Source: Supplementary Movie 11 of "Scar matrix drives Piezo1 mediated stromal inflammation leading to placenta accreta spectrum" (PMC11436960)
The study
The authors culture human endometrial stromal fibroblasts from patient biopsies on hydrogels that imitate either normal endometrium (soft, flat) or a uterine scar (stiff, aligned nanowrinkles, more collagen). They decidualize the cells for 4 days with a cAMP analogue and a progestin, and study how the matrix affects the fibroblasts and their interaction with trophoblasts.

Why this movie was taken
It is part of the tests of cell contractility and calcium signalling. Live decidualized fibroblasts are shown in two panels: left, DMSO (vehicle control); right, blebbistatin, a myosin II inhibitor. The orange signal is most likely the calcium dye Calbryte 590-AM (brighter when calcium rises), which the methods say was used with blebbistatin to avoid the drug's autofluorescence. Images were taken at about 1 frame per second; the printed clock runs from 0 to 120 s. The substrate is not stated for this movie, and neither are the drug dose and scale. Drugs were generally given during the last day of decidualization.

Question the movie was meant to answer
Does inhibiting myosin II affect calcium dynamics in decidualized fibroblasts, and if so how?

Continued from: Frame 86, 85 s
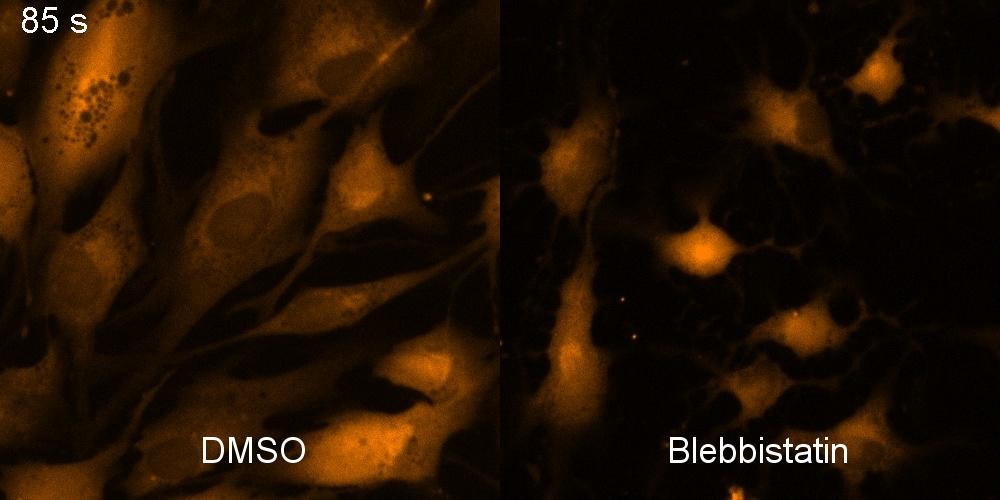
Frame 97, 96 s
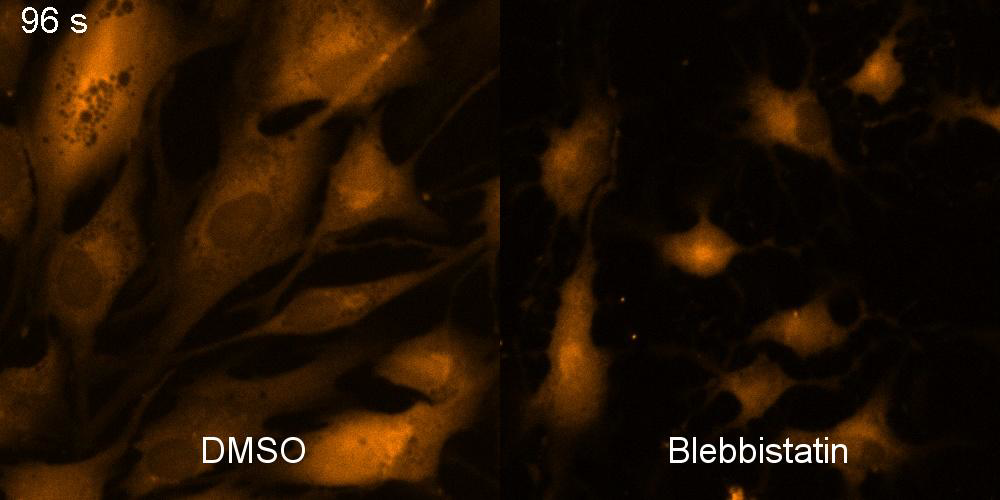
The upper control fibroblast fires as the earlier responders recover. It had faded to rest by about 70 s after a modest rise near 30 s; now its cytoplasm brightens from about 89 s and is half-way up by 94 to 95 s. Its nucleus, a dark oval until then, follows about a second later and almost merges with the cytoplasm by 96 s, as calcium probably enters through nuclear pores. The triangular and central cells touching it do not follow, so this rise too is so far confined to one cell. A thin process beneath the triangular cell stands out from about 90 s, possibly a local calcium rise, though slight movement or focus could explain it.

Under blebbistatin, the compact central cell dims steadily from about 84 s and its lower-right neighbour keeps dimming, without visible shape change. Their elevations therefore end without normal myosin II activity. The left-edge control cell also fades, its nucleus re-emerging about 20 s after its peak.

No treated cell clearly starts a rise. Clearance thus continues in both conditions, but one further control event cannot establish a difference in firing rate.

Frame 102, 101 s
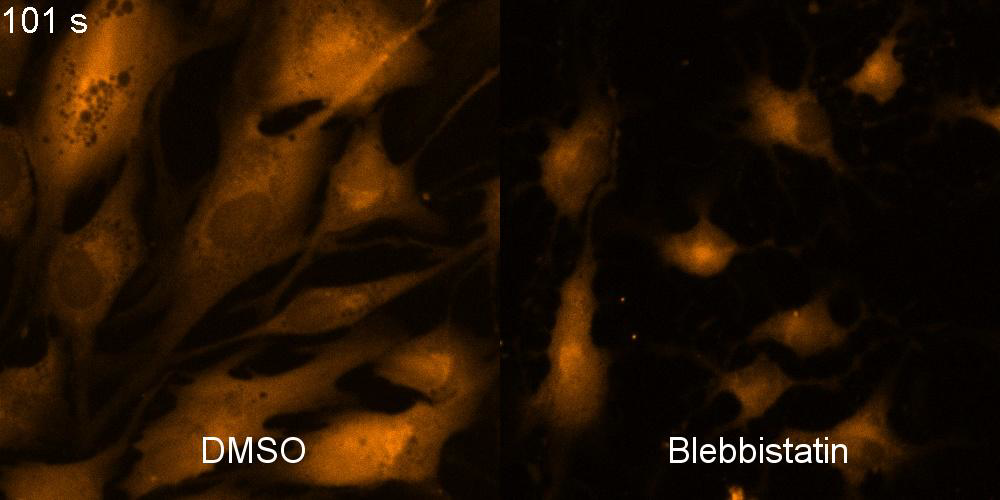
A control fibroblast fires for the second time. The broad cell below the spindle-shaped one, which fired around 26 s and recovered, brightens again in the arm nearest the spindle cell, half-way up there by about 97 s, and the front crosses its body by 100 to 101 s. Its nucleus, a dark oval at 96 s, is filling last, as it did before. In about 71 s its pumps have restored a low resting level and its stores or entry pathway can support another rise. The same starting arm and direction suggest a fixed trigger site, perhaps a cluster of anchored IP3 receptors; in HeLa cells such clusters are tethered to actin (PMC8302619). Repetitive spiking is known in cultured fibroblasts (PMC3653915), though two events do not establish a rhythm. The spindle cell does not follow this time, which weakens the idea that these two are coupled.

The upper control cell reaches a plateau. The adjoining shoulder of the central cell is brightening by 101 s, probably the start of a second wave from the same end.

Treated fibroblasts hold steady or fade slightly, with no new rise.

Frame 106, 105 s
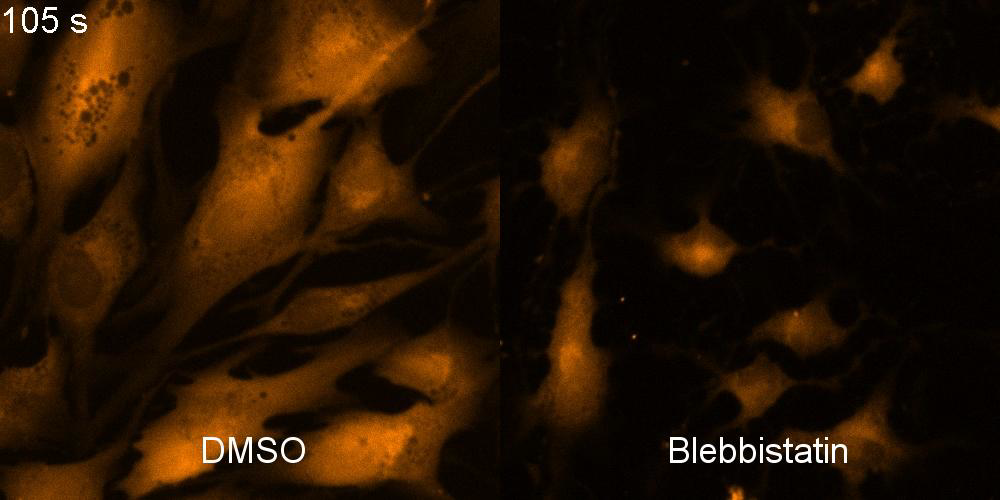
The central control fibroblast fires again, sending a second calcium wave along the same route as the first. It begins at the shoulder touching the upper cell, half-way up there at about 101 s, fills the cytoplasm above the nucleus by about 103 s and hides the dark nuclear oval by 105 s, with the tail still dimmer. A repeated origin and direction suggest a fixed trigger site, perhaps a sensitive cluster of IP3 receptors or the contact with the upper cell. That cell's own rise came first both times, by about 6 s now and 1 to 2 s before; the repeated order fits signalling across the contact, but the changing delay argues against a simple relay. The triangular cell does not follow.

The interval of about 69 s since its first wave resembles the 71 s of the broad lower cell, which stays high. That probably reflects the time needed for store refilling and receptor recovery, though each cell gives only one interval.

Treated fibroblasts show no new rise. Several that were clearing calcium at the start had already fired again between about 52 and 68 s, so a pause now is weak evidence for a drug effect.

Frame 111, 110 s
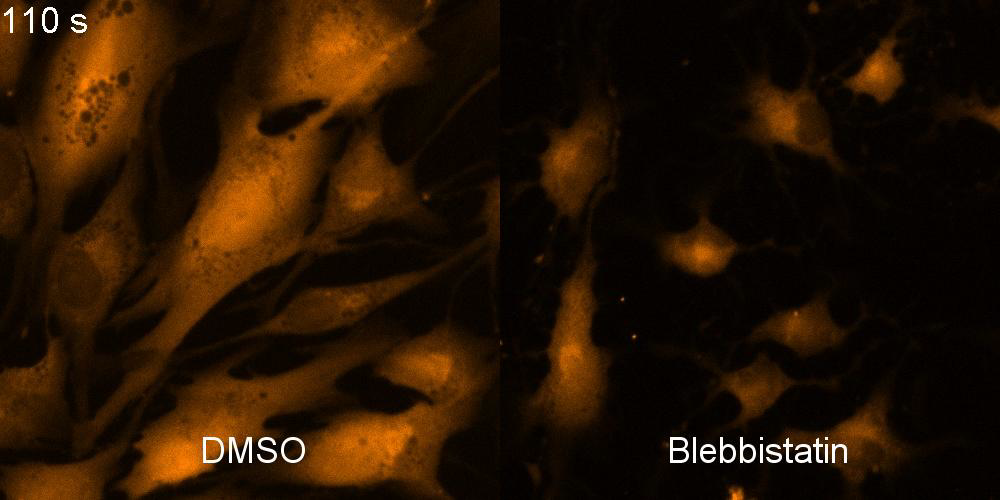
The central control fibroblast's second calcium wave passes through its nuclear region and into the tail, closely repeating the first. The nuclear region becomes the cell's brightest part by 107 to 108 s, and the tail fills at about 107 to 109 s and is bright along its length by 110 s. From the start near 101 s the crossing takes roughly 7 to 8 s, matching the first wave. The second rise is smaller, however, in both nucleus and upper cytoplasm, while resting brightness is unchanged, so bleaching is not the cause. IP3 receptors probably recovered well after about 69 s, but the store may not have refilled completely; the dye does not measure it.

The cell's outline holds, so any calcium-activated myosin pulling is too small, too slow or too balanced by adhesions to show yet. The left-hand neighbour, which followed the first wave, still has a dark nucleus. Cells cut off at the top corner and lower left brighten again.

Treated fibroblasts show no clear new rise, though the upper-left cell edges up slightly.

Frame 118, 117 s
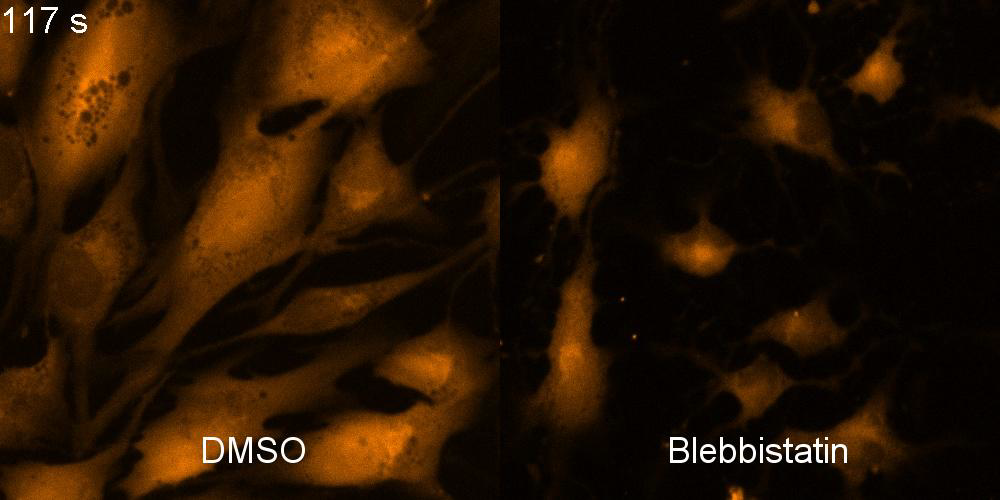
A blebbistatin-treated fibroblast now fires again, so repeated calcium rises probably do not require normal myosin II activity. The upper-left treated cell creeps up from about 110 s, steepens at about 115 s and is still climbing at 117 s, when its darker nuclear region has largely merged with the cytoplasm. Its outline holds and the treated cell below stays steady, so neither rounding up nor a panel-wide shift explains it. This comes about 62 s after its previous rise, close to the roughly 70 s of two control cells, and it had been clearing an earlier rise at the start. Store refilling and IP3 receptor recovery could therefore set a similar interval in both conditions. The lower-right arm of the upper central treated cell also brightens slightly, possibly a local rise.

The central control fibroblast is clearing calcium: its tail and then its nuclear region dim from about 112 s. Its left-hand neighbour begins a slow climb at about 112 s, up by roughly a tenth at 117 s although its nucleus still looks dark. That start is again 4 to 5 s after the front passed the tail, as in the first round, which modestly strengthens the case for coupling.

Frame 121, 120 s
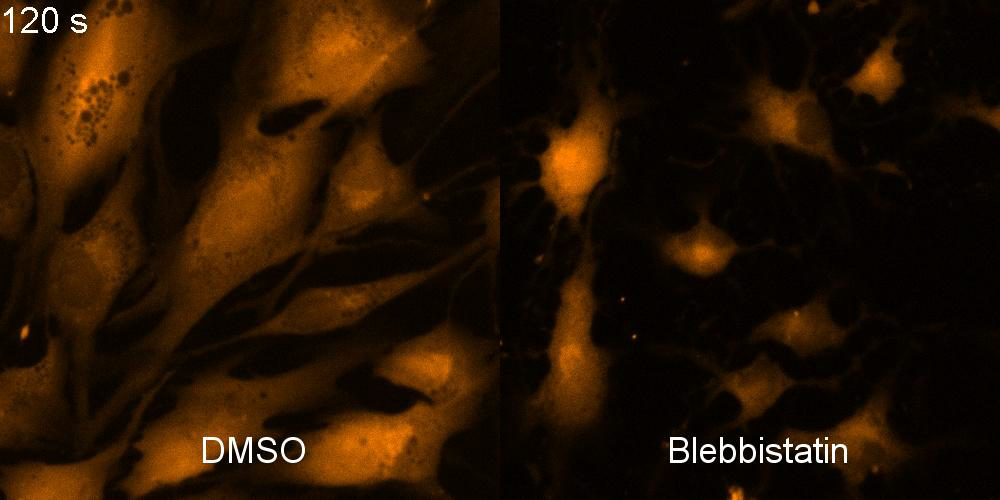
The upper-left blebbistatin-treated fibroblast drives its second recorded calcium rise much higher, so normal myosin II activity is probably not needed for a strong repeat. Its Calbryte signal climbs steeply over the last 5 s, filling the upper arm and short processes and hiding the nucleus. The outline holds, and the treated cells nearby do not follow. By 120 s it is about 2.5 times its resting level, already close to the peak of its previous rise, so its store or entry pathway had probably recovered well. The peak is not captured.

The central control fibroblast keeps clearing calcium. Its left-hand neighbour's nucleus and cytoplasm continue to brighten slowly, by about 10 to 25%, probably the start of a second rise about 70 s after its first.

Over two minutes, both conditions show rises, a travelling wave, recovery and repeats. Blebbistatin therefore does not abolish calcium dynamics here; rise times, wave crossing times, durations and repeat intervals overlap between the two fields, and a modest change in frequency would need many more cells.

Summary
Decidualized fibroblasts keep cytosolic calcium low with ER and plasma-membrane pumps, and spike when calcium is released from stores or enters through channels. Many cells in both conditions are already clearing a rise at 0 s. In control, the spindle cell (steepest 15 to 19 s), broad lower cell (25 s), central cell (32 s), vacuole-containing cell (42 s, steep at 46 s), left-edge cell (67 s) and upper cell (89 s, after a modest rise near 30 s) fire, as do several cells cut off by the field. In the lower and central cells the rise crosses as a wave in about 5 and 8 s, as expected if released calcium recruits further IP3 receptors. Both fire again, half-way up at about 97 and 101 s.

Blebbistatin-treated cells are compact with branching arms, as expected without normal myosin II tension. Four clear calcium from the start. A bottom cell rises modestly from 17 s. Large rises follow in the upper central and upper-left cells (from about 50 s), the small cell beside them (peak 65 s), the compact cell (from 52 s, faster after 61 s) and its neighbour (63 s). The upper-left cell repeats, steeply from 115 s. Most rises reverse within tens of seconds without visible shape change.

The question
The movie answers partly. Inhibiting myosin II does not abolish calcium dynamics: treated fibroblasts start rises, carry one across a cell in about 8 s (59 s), clear it and fire again (120 s). Kinetics overlap: the main rises take about 5 to 14 s in control and 5 to 19 s treated, and most last roughly 12 to 36 and 13 to 28 s at half height. Whether frequency falls is unclear: I count about 12 rises of at least 1.5-fold among some 14 control cells, and six among some nine treated cells. Treated cells start no large rise between 0 and about 50 s, but four were recovering from one then. In human mesenchymal stem cells blebbistatin blocked ER release evoked by pulling on the membrane but not membrane calcium entry (PMC4337650); the spontaneous rises here apparently do not depend on such pulling. This is one field per condition with different cell shapes and contacts, and an unratioed dye. Drug efficacy is inferred from shape alone.

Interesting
First, repeats come after 69 and 71 s in two control cells and 62 s in one treated cell. Matching the decline seen at 0 s to the later one gives about 80 s for the left-edge control cell and roughly 67 to 95 s for four treated cells. A shared recovery step, such as store refilling or IP3 receptor recovery, may set the interval. Confidence is moderate, with one or two intervals per cell. Longer recordings with SERCA inhibition, IP3 receptor block or calcium-free medium would test it.

Second, the central and lower control cells each send two waves from the same end along the same route. This suggests fixed trigger sites, perhaps IP3 receptor clusters anchored to actin (as in HeLa cells, PMC8302619) or a cell contact. The upper cell rises before the central one both times, and the vacuole-containing cell begins to rise 4 to 5 s after both central waves pass its side. The routes are fairly certain; their cause is not. Local IP3 uncaging, receptor imaging and gap-junction or purinergic blockers could separate these.

Third, the nuclear signal follows the surrounding cytoplasm by about a second or less and fades in step with it, with or without blebbistatin, so nuclear pores probably pass calcium freely. Its fold rise is about twice as large in several cells of both conditions, which may reflect dye trapped in cytoplasmic organelles rather than more nuclear calcium. The timing is fairly certain; the cause is a guess. Nuclear-targeted, ratiometric sensors would test it.

